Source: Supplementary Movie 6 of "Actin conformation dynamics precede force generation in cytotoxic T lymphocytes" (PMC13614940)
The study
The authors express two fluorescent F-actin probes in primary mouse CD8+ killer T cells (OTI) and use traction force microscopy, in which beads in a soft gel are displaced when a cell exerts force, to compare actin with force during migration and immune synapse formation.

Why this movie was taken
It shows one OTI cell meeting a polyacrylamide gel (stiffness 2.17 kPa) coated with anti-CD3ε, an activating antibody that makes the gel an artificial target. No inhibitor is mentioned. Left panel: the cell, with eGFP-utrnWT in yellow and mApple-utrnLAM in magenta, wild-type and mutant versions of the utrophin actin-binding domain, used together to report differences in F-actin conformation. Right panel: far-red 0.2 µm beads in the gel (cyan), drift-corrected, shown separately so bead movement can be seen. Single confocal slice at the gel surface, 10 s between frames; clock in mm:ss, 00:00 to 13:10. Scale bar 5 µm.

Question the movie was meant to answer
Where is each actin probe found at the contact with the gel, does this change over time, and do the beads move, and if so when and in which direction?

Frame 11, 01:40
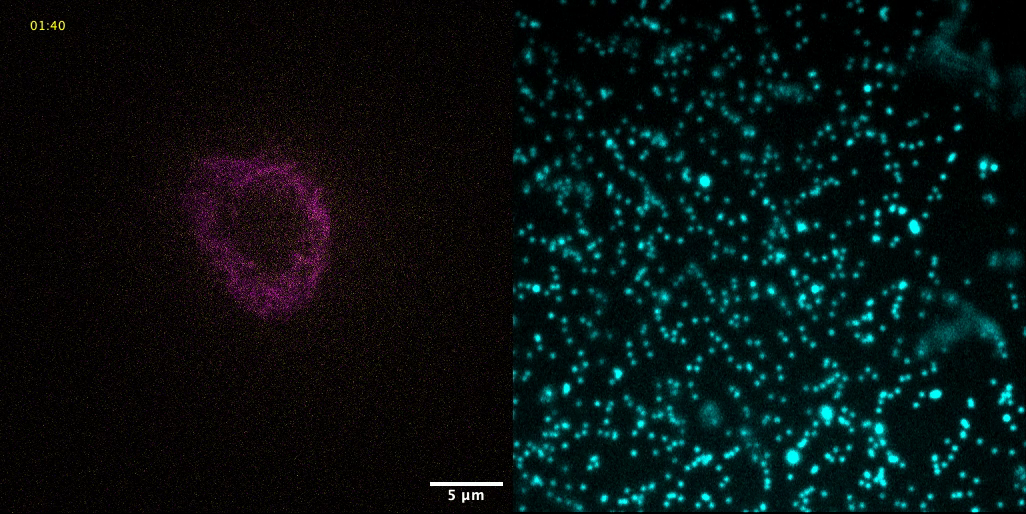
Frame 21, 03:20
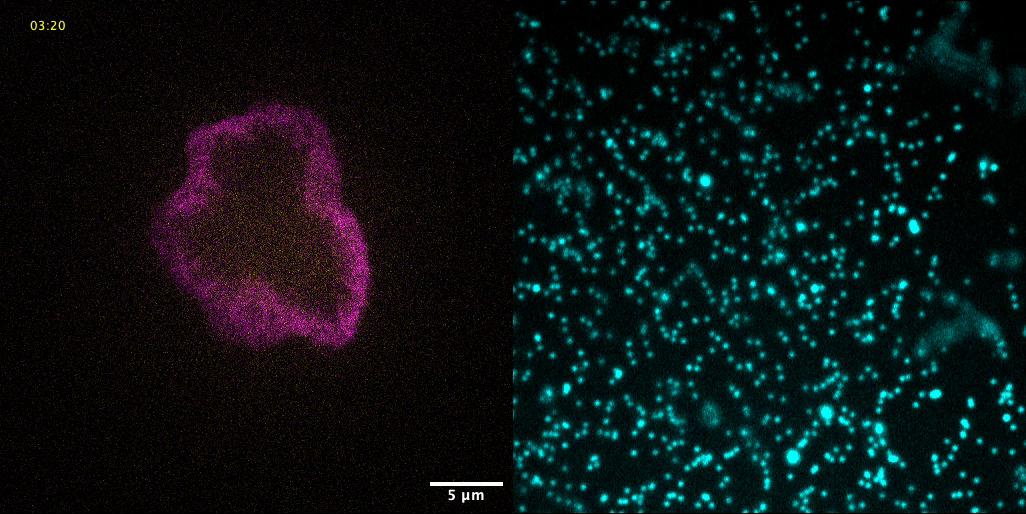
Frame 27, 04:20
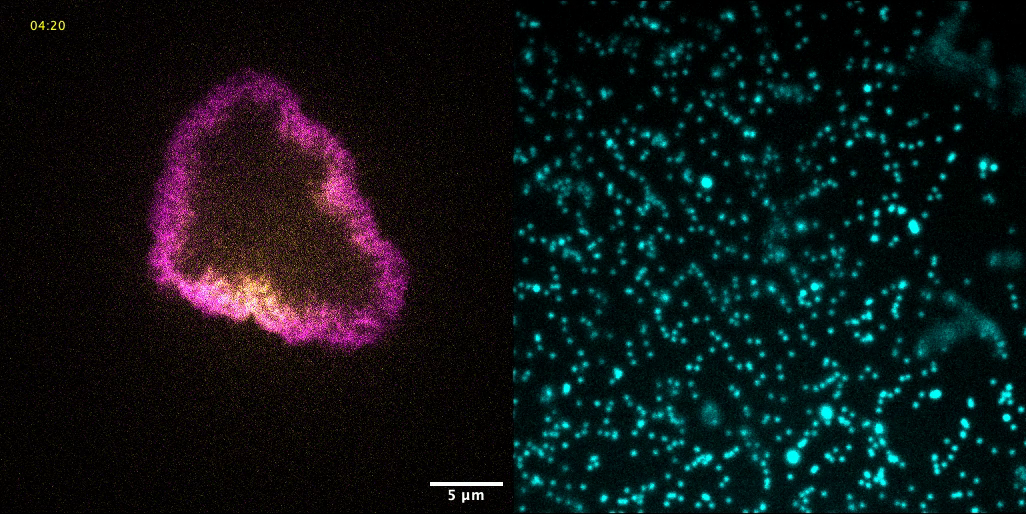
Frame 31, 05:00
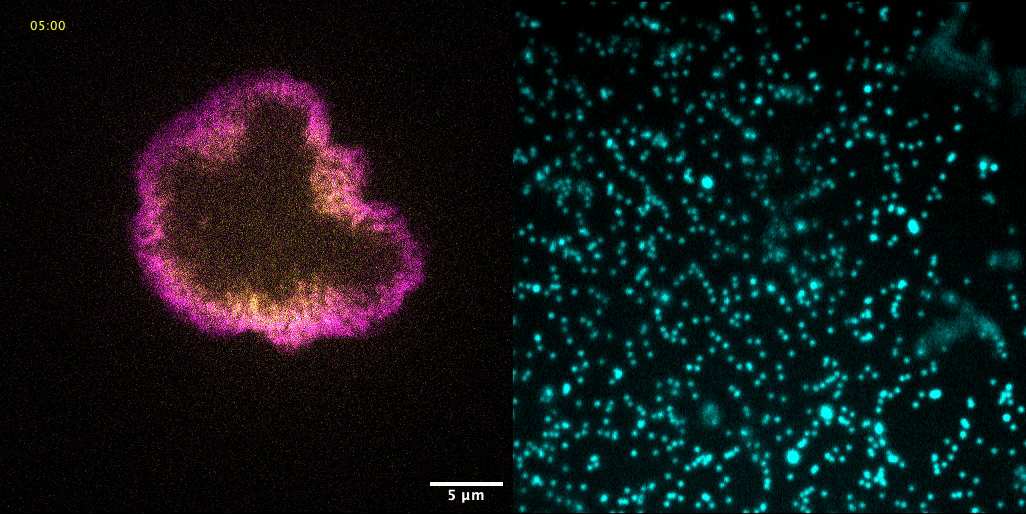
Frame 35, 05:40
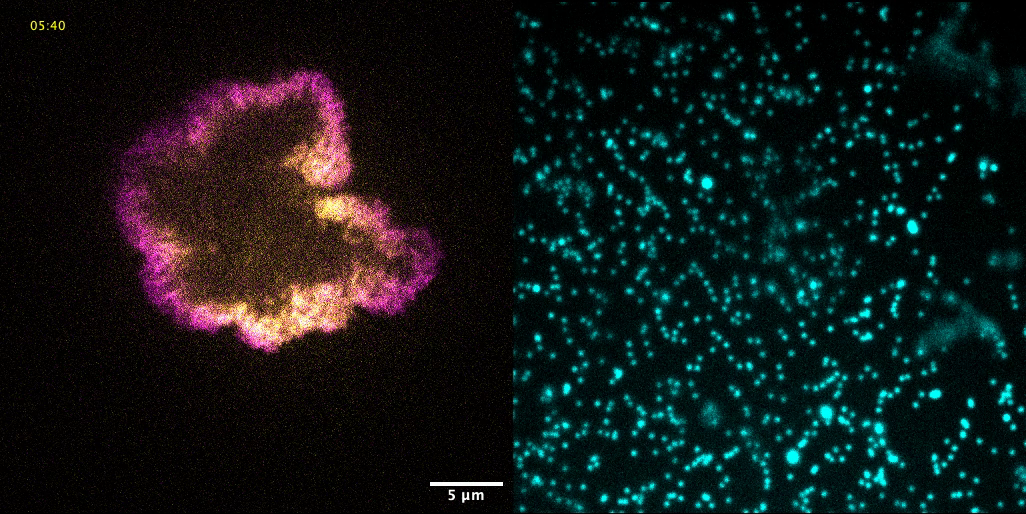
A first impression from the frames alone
The two-sided synapse may inherit the cell's pre-contact front-rear axis. Seen: before spreading (00:20–01:00) utrnLAM marks the first touch while utrnWT sits on one side of it. The contact then becomes an almost closed utrnLAM ring with no obvious probe polarity. When utrnWT returns from 03:40 it does so on the flank facing the former utrnWT-rich region. By 06:50 the utrnWT-rich side and utrnLAM-rich arc lie roughly along the original axis, perhaps 30–40° off it. Inference: uropod components or cell-body position could bias where the synapse later condenses, even though the artificial target is uniform. This is one cell, so chance alignment is quite possible.

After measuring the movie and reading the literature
Killer cell synapse lopsided along its arrival axis
One killer T cell landed on a uniformly coated gel front first with its presumed tail to the lower right, spread into a nearly even ring, and then became lopsided again along nearly the same direction, but with a single cell this could easily be chance.

What is missing comes first: this is one cell (1 of 1), no other gel synapse movie is published, and no uropod or centrosome marker is present. The test the claim needs, arrival angle against later angle in many cells, cannot be run here.

A crawling killer T cell has a front and a tail. In Movie 1 one actin probe (utrnLAM) marks the front and the other (utrnWT) the rear. Movie 6 begins before the cell has settled. A utrnLAM-rich front is touching down while a utrnWT-rich blob, probably the tail, sits 10-14 um away to the lower right, on an axis of 294-312 degrees. The blob moves towards the contact and leaves the gel plane as a round utrnLAM ring opens.

For the next two minutes the contact shows no usable memory of that axis: the utrnWT centre lies within 0.8 um of the contact centre, and the weak probe-ratio dipole points 91 degrees away. Then symmetry breaks. utrnWT returns first at the bottom, averaging 269 degrees, joined by a second focus at the future cleft on the right. By 05:10-06:40 the axis is 314 degrees and by 06:50-08:10 it is 327, so 12-25 degrees from the arrival axis, or 31 by the ratio dipole. At its height the lower-right half holds about 2.5 times the utrnWT of the other half. The lower-right edge retracts; the upper-left edge stops advancing after about 06:00, so this is retraction on one side more than renewed crawling. By about 10:30 the polarity has faded.

So the pattern the first reader described is real. Saturation and unmixing do not explain it. A second cell is not excluded: blob and edge glow fade as the ring forms and a line profile shows extra signal on the contact side, but haze sampled around the blob is strongest up and up-right, not squarely towards the contact.

The cause cannot be decided. One randomly directed axis would fall this close about one time in six, and the 60-degree swing, the even ring and the later loss all count against a fixed memory.

The paper reports biased probes before contact. Asked in review why utrnWT is asymmetric, the authors answered 'simply biological stochasticity'. Their Supplementary Fig. 3f starts at about frame 14-15, after the blob has gone. Synapse symmetry breaking itself is known. Whether its direction follows arrival polarity was not addressed in what I could read or search. This movie poses that question and does not answer it.

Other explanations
1. Chance direction of symmetry breaking ('biological stochasticity', the authors' own answer to a reviewer). For: single cell, about 0.17 chance of agreement, ring dipole 91 deg off, swing of about 60 deg and later loss. Against: nothing decisive. About 0.5.

2. Cell body or folded uropod lying over the lower-right of the contact, mechanically biasing retraction or adding out-of-focus utrnWT. For: green haze outside the contact points to 287-320 deg (window means) in frames 23-50. Against: the haze follows the bright in-plane utrnWT, so it is not an independent marker; the condensed utrnWT is sharply in focus. This is a mechanism for inheritance more than an alternative. About 0.2, overlapping with inheritance.

3. The early utrnWT blob is a second cell. For: 10-14 um gap, single slice, a two-colour glow at the right edge in frames 4-8; haze 5 um around the blob in frames 6-7 is strongest at 30-90 deg, up and up-right, and weaker at 120 deg, nearest the direction of the contact, and shows no clear bridge in frames 2-5. Against: a line profile in frames 6-8 has more green between blob and contact than an equal distance beyond the blob, and blob and edge glow fade together as the ring forms; utrnWT-rich tails are seen in Movies 1 and 8. About 0.2. If true, the finding falls.

4. Gel or coating non-uniformity at lower right. Not measured; the bead layer says nothing about antibody. About 0.1.

5. Unmixing, saturation or display artefact: excluded as the cause of the axis.

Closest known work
Nearest opened: PMC7049817 (keyword passages): T-cell synapse symmetry, loss of actin foci and WASP-linked tension before polarisation and renewed migration. Same: a symmetric synapse becomes polarised. Differs: cell type and probe and, in passages read, no test of whether the new direction follows the earlier one. Left as new: only the question of direction, with one cell.

PMC13614940 (source, opened): same cell; reports pre-contact bias and WT recovery; does not link the two axes, calls the asymmetry stochastic in review.

PMC5775504 (opened, keyword passages): synapses versus motile kinapses; my keywords found only a reference-list passage.

PMC2928276 (opened, keyword passages): TCR stimulation gives T cells with several lamellipodia and no uropod. It speaks against an intact uropod persisting; no axis test in passages read.

Abstract openings only: PMC7688639, CH1-CH2 mutants marking front or rear actin; PMC2707003, NK cells, symmetric spreading versus asymmetric spreading/migration; PMC12457651, the centrosome dictates the polarisation axis in T cells, a possible carrier of axis memory.

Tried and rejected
First mask (adaptive percentile) dropped the dim utrnLAM rim in frames 36-46 (area 159-193 um2 in several frames against about 270), so it was replaced by an Otsu mask with stable areas. Frames 8-9 were left out of the contact-axis windows because the fading blob haze biases them. Halo outside the contact was tried as an independent marker of cell-body position and rejected, since it follows the bright in-focus WT. Haze sampled around the early blob was tried as proof of a single cell and did not give it. Movies 8-9 were tried as a repeat and rejected: the approach is roughly along the contact normal and the contact is not seen face-on. Forward crawling was tried as the reading of the late edges and narrowed: the upper-left edge is nearly flat after frame 36. Frame-to-frame statistics were not used as evidence, because neighbouring frames are strongly correlated (0.92 at lag 1, 0.62 at lag 10).

